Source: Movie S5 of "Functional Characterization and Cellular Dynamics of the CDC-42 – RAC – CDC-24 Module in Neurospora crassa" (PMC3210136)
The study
The authors examine two Rho-type GTPases, RAC and CDC-42, and the exchange factor CDC-24 in the filamentous fungus Neurospora crassa, using mutants, in vitro exchange assays and live confocal imaging of fluorescently tagged proteins in growing hyphae, branches and germinating spores.

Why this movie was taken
It is a time course of RAC during lateral branch initiation. The strain lacks its own rac gene and expresses RAC tagged at its N-terminus with YFP, under the Aspergillus nidulans gpdA promoter. Yellow shows YFP-RAC; there is no second marker. Living hyphae were imaged on an inverted laser scanning confocal microscope (100x oil objective) by the inverted agar block method. No drug treatment is stated for this movie. Single fluorescence panel, 9 frames; the frame interval is not given and no clock is printed. Scale bar 10 µm.

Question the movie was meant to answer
Where in the hypha is YFP-RAC found over the course of lateral branching, and does its distribution change with time?

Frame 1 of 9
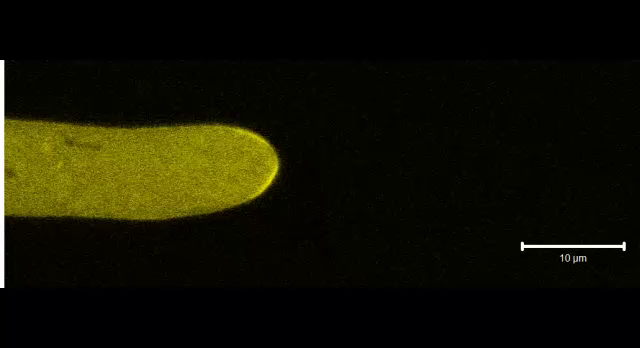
A Neurospora hypha extends only at its apex, where vesicles fuse with the plasma membrane and deliver new membrane and wall. RAC, a Rho-type GTPase, helps choose and maintain such sites. In general, its GTP-bound form sits on the membrane through a C-terminal lipid and engages effectors that organise actin and secretion, while a GDI holds the GDP-bound form soluble in the cytosol. CDC-24 is the exchange factor that loads GTP. Branching requires a second polarity site to be set up on a flank that was not growing, so the movie asks whether RAC marks that site and how its distribution then changes. YFP-RAC reports where the protein is, not whether it is active.

At the start, this hypha, about 9 µm wide, has one polarised site. YFP-RAC lines the apical dome as two arcs, one on each shoulder and one of them stronger, and drops to the cytoplasmic level in a short gap between them at the front. In this optical section that is what a membrane ring around the pole would look like. RAC fades again along the flanks. In Neurospora, the polarity protein BUD-6 also spares the very tip [PMC5133687]. Much of the RAC fills the cytoplasm, probably a soluble reserve that the gpdA promoter may enlarge. The small dark gaps behind the tip are probably organelles that exclude it. No lateral bulge or flank patch is visible, so branching has not visibly begun, and one frame cannot show whether the tip is extending.

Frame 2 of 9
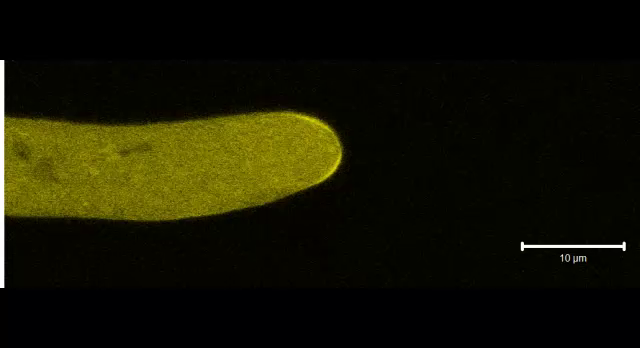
The hypha is actively extending, and RAC keeps its place at the growing end. The apex has advanced about 6 µm while the contours of the older flanks stayed nearly in place, so this is tip growth rather than drift of the whole cell. The membrane that formed the previous dome now lies in the flank and no longer carries the strong YFP-RAC arcs, which have re-formed on the new dome. RAC must therefore be replaced or repositioned as the surface expands, probably by cycling between membrane and cytosol, by vesicle delivery and retrieval, or by both.

The arcs on the two shoulders are now nearly equal, and the gap at the front has moved forward with the tip. The bare pole is therefore a maintained feature of this apex, as expected for a RAC ring that surrounds the growth centre. The apex has tilted slightly toward the shoulder that was weaker before. That could reflect steering, but a focus change could also alter the balance. An elongated, RAC-excluding organelle, probably the same one as before, has moved forward about 5 µm, consistent with cytoplasm following the tip. The flanks still show no RAC patch or branch bulge.

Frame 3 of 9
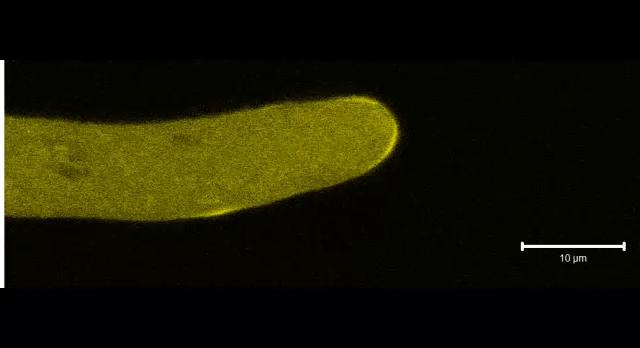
The hypha has set up a second RAC site on its flank while its apex keeps growing. A YFP-RAC patch about 4 µm long now lines the membrane on the outer side of the bend, nearly 20 µm behind the tip. That stretch of flank lacked a patch in the previous frame and already lay behind the dome, so this is new local accumulation, not RAC left behind by growth. The wall there shows no clear bulge, so RAC gathers before visible outgrowth, as expected if it helps choose a branch site. The patch is strongest in its middle, unlike the parent apex with its bare pole. Recruitment from the cytosolic pool, amplified by local GTP loading through CDC-24, is a likely route, but this movie cannot test it.

The apex gained another 6 µm or so and kept RAC on both shoulders, with the same gap between them. The gap sits toward the side to which the hypha is bending, which suggests that the ring surrounds a growth centre shifted that way. The new site has not visibly stopped the old one, and the continued bend supports real turning over a focus effect.

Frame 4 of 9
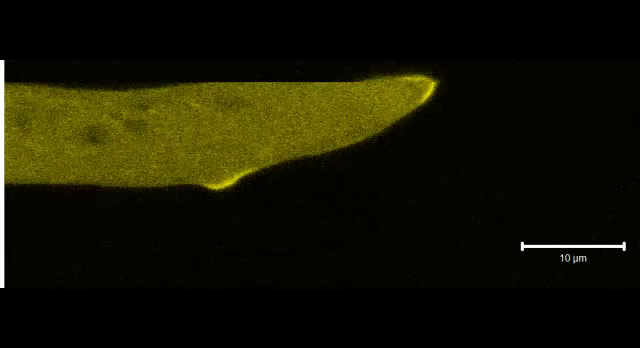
The RAC site on the flank has begun to act as a growth site. The wall beneath the YFP-RAC patch now pushes out by a bit under 1 µm, while neighbouring flank keeps its earlier contour, so expansion is confined to the marked membrane. RAC covers the small bulge as a brighter, longer cap, now about 5.5 µm across and nearly twice as bright as the cytoplasm. The cap is unbroken, so the new site does not yet have the bare pole of the parent tip. Accumulation came first and outgrowth followed, which fits RAC helping to start the branch, though order alone does not prove cause. Probably RAC and its effectors now focus actin and vesicle delivery here, softening and extending the wall against turgor.

The parent apex still carries RAC and has advanced by roughly 5 µm, so the two sites coexist without clear arrest of the old one. Its pointed shape is not evidence of weakening, because the field jumped during the scan and a strip about 3 µm deep, including much of the dome, was not recorded. RAC-excluding bodies, probably organelles, again lie farther forward, consistent with continuing cytoplasmic flow toward the tip.

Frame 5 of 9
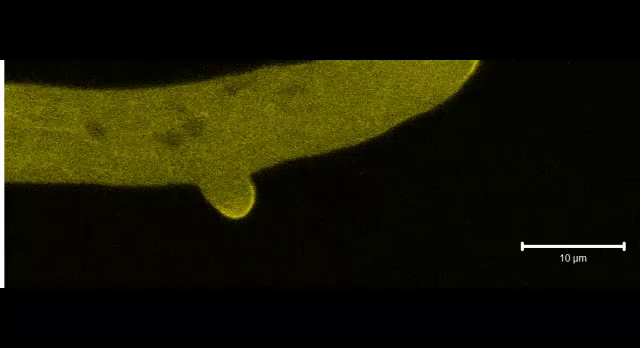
The flank site has become a true branch with its own tip. The bulge has grown out by about 3 µm into a rounded dome, and its base, about 5 µm wide, matches the membrane the RAC patch occupied before. RAC has moved with the growing surface: YFP-RAC now lines the dome as a thinner, dimmer cap and has faded from the neck, repeating the way older membrane lost RAC at the parent apex. The cap runs unbroken across the front, so the young tip does not yet show the parent's bare pole. Local RAC has probably been spread over new membrane, while recycling or renewed recruitment keeps it at the tip. The cap extends farther up the side facing the parent apex, which may bias growth that way, though one plane cannot settle this. Cytoplasm carrying soluble RAC fills the branch, and no septum is visible at its base.

The parent has advanced at least 3.5 µm and is leaving the field. Its visible shoulder still carries RAC and looks rounded again, confirming that its earlier pointed shape came from the scan jump.

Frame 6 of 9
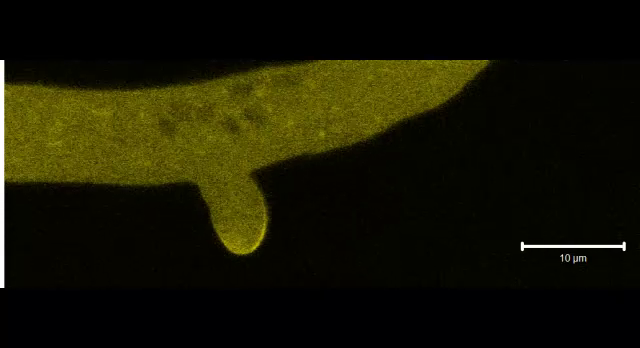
The branch is now elongating as a young hypha, with RAC carried forward on its own apex. The tip has advanced about 3.5 µm, slightly more than over the last interval, while the neck has kept its position and width. Expansion is therefore concentrated in the RAC-lined dome, and the membrane left behind loses its YFP-RAC rim, as in the parent.

RAC still reaches farther up the side facing the parent apex and is now brightest there. That side has widened by roughly 0.7 µm and the tip has shifted slightly the same way, which modestly supports the suggested growth bias. Relative to the cytoplasm inside the branch, the rim is about as strong as before on that side and only a little weaker at the front. Membrane RAC is therefore largely maintained as the surface expands, and the general dimming is probably bleaching. The cap still crosses the front without a bare pole.

The parent shoulder that carried RAC is now bare flank, as expected if its apex grew onward out of view. RAC-excluding bodies, probably the same organelles, have moved about 6 µm forward with the parent cytoplasm and the leading ones now lie beside or beyond the branch mouth. None visibly entered the branch, so bulk flow probably still favours the parent tip.

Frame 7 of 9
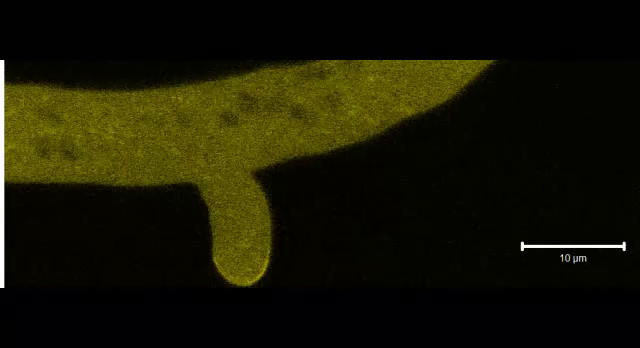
The branch keeps extending by tip growth, and RAC continues to renew its cap on the newest membrane. The tip has advanced about 3 µm, close to the last interval, so elongation looks steady rather than accelerating. The YFP-RAC rim has left most of the side facing the parent apex, which has widened only about 0.3 µm, and now reaches a similar distance up both shoulders of the dome. It remains brighter on the side facing the parent apex, about 1.5 times the cytoplasm against 1.2 times on the other. Behind it the branch walls have become nearly parallel, as expected once surface expansion is confined to the apex. The tip now advances almost straight although RAC is still lopsided, so uneven RAC does not by itself predict the direction of growth here. RAC removal from the flanks appears to keep pace with its recruitment at the tip.

RAC-excluding bodies in the parent have again moved about 6 µm toward its apex, and others have arrived from behind. None visibly entered the branch. The parent apex is probably still growing out of view, roughly twice as fast as the branch if its earlier rate has held.

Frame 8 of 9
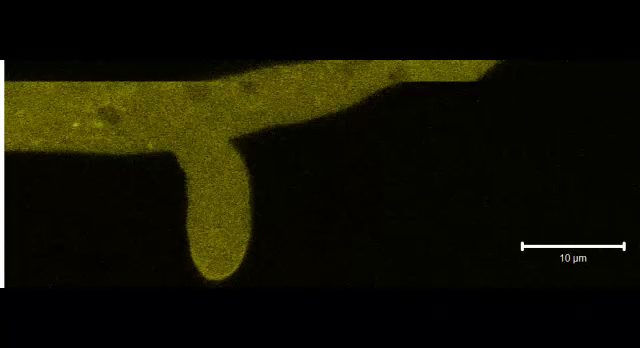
The branch goes on elongating as an apically growing hypha. Measured from its mouth, the tip has gained about 2.5 µm, similar to or slightly less than over the last interval, and almost in line with its previous course. The neck is unchanged and the dome is a little more tapered, which fits expansion being focused near the apex. The shaft looks about 0.4 µm wider, perhaps because it is still filling out. The field was moved during this scan, so the parent's straight-cut flank is not a real thinning.

YFP-RAC still lines the dome, now almost evenly, but its rim is clearly fainter while growth continues: about 1.2 times the cytoplasm, down from up to 1.5. The cytoplasm is as bright as before and the branch edges are equally sharp, so bleaching or an obvious focus shift does not explain the fall. Probably less RAC now sits on this membrane than at initiation, though a small change in the plane through the tip remains possible. A strong cap is therefore not obviously needed to keep this rate.

Two bright YFP-RAC spots stand out in the parent behind the branch, above the fainter specks already seen there. The study's movie of a mature YFP-RAC hypha shows larger bright rings in the older part, resembling vacuoles, so these may be vacuole-associated protein or endosomes, but one frame cannot identify them.

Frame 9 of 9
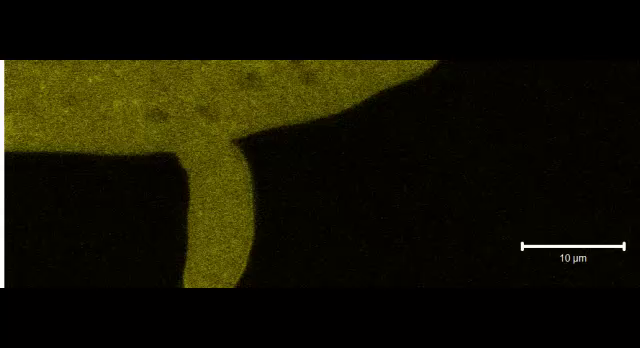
The branch keeps growing and starts to curve away from the parent apex. Its tip has left the field, and the shaft is still about 5.5 µm wide at the edge. That width lay nearly 3 µm behind the previous tip, so the advance was probably at least 2.5 µm, with no clear slowing. Just behind the tip, the side toward the older hypha has expanded while the opposite side curves inward, so apical growth has probably shifted that way. The RAC cap is now out of view, so its part in this turn cannot be judged.

The visible flanks carry no distinct RAC rim, and no septum separates the cytoplasms. RAC-excluding bodies lie near the branch mouth, but none has visibly entered. The earlier YFP-RAC spots have not persisted as bright points, so they were probably mobile or left focus.

Overall, RAC marked the flank before outgrowth, then followed the branch apex in a fainter crescent.

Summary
A Neurospora hypha grows by delivering membrane and wall to its apex. RAC, a membrane-binding Rho GTPase with a large cytoplasmic pool, is thought to help focus that delivery. No clock is given, so times are frame numbers. In frames 1–3 the parent hypha extended about 6 µm per interval while YFP-RAC lined both shoulders of each new dome, spared a short stretch at the pole, and left the older flanks. One optical section of a ring around the pole would look like this. In frame 3 RAC also gathered on a still-smooth flank nearly 20 µm behind the tip. The wall bulged beneath that patch in frame 4 and formed a dome by frame 5. In frames 6–8 the branch elongated about 2.5–3.5 µm per interval. Its RAC cap was strongest on the side facing the parent apex in frames 6–7, then became even and faint in frame 8. In frame 9 the branch curved away from the parent apex and its tip left view. Probably, local activation and recycling hold RAC at the tip as the surface expands.

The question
YFP-RAC is found throughout the cytoplasm and on membrane at growing sites, and its membrane distribution changes during branching. It lines only the shoulders of the parent apex in frames 1–2, adds a flank patch before outgrowth in frame 3, caps the bulge in frame 4, and lines the branch dome in frames 5–8, leaving the neck and flanks bare. The parent apex keeps its RAC at least through frame 5. The movie answers clearly for where RAC goes and in what order. Relative to cytoplasm, which allows for bleaching, the rim at the new site was strongest in frame 4 (nearly twofold), about 1.6-fold at its peak in frames 5–6, up to 1.5-fold in frame 7 and about 1.2-fold in frame 8. Timing stays open because the interval is unknown and both tips leave view. The movie cannot show RAC activity or necessity.

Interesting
First, the parent apex had a RAC-free pole, whereas the new site carried an unbroken cap through frame 6. In the study's other movies, mature YFP-RAC tips show the same bare pole and YFP-CDC-42 peaks there instead. RAC may start a branch as a patch and be displaced from the pole as the tip matures. Confidence is high for the parent gap, low for the maturation. Image both GTPases together in one branch until its tip is mature.

Second, RAC was brightest around initiation, then faded while branch elongation slowed only slightly. Starting a site may need more RAC than maintaining one. Confidence in the fading is fairly good, since cytoplasmic brightness and edge sharpness did not change between frames 7 and 8, but low in the interpretation. Use z-stacks with an inert membrane marker, and remove RAC acutely before or after emergence.

Third, RAC-excluding bodies moved forward with the parent cytoplasm, and none visibly entered the branch. In the study's GFP-CDC-24 movie, similar bodies lie inside a branch about 11 µm long with a comparable 5 µm neck, so the neck alone need not exclude them. This branch may simply have received little bulk flow yet. Confidence is moderate that entry was rare in this plane, and low on cause. Label nuclei and vacuoles, track them in three dimensions, and measure flow as the branch lengthens.

Fourth, the branch arose on the convex side of a bend. Turning may bias site choice through membrane tension or vesicle delivery. Confidence is low, from one branch. Score many branches against curvature.

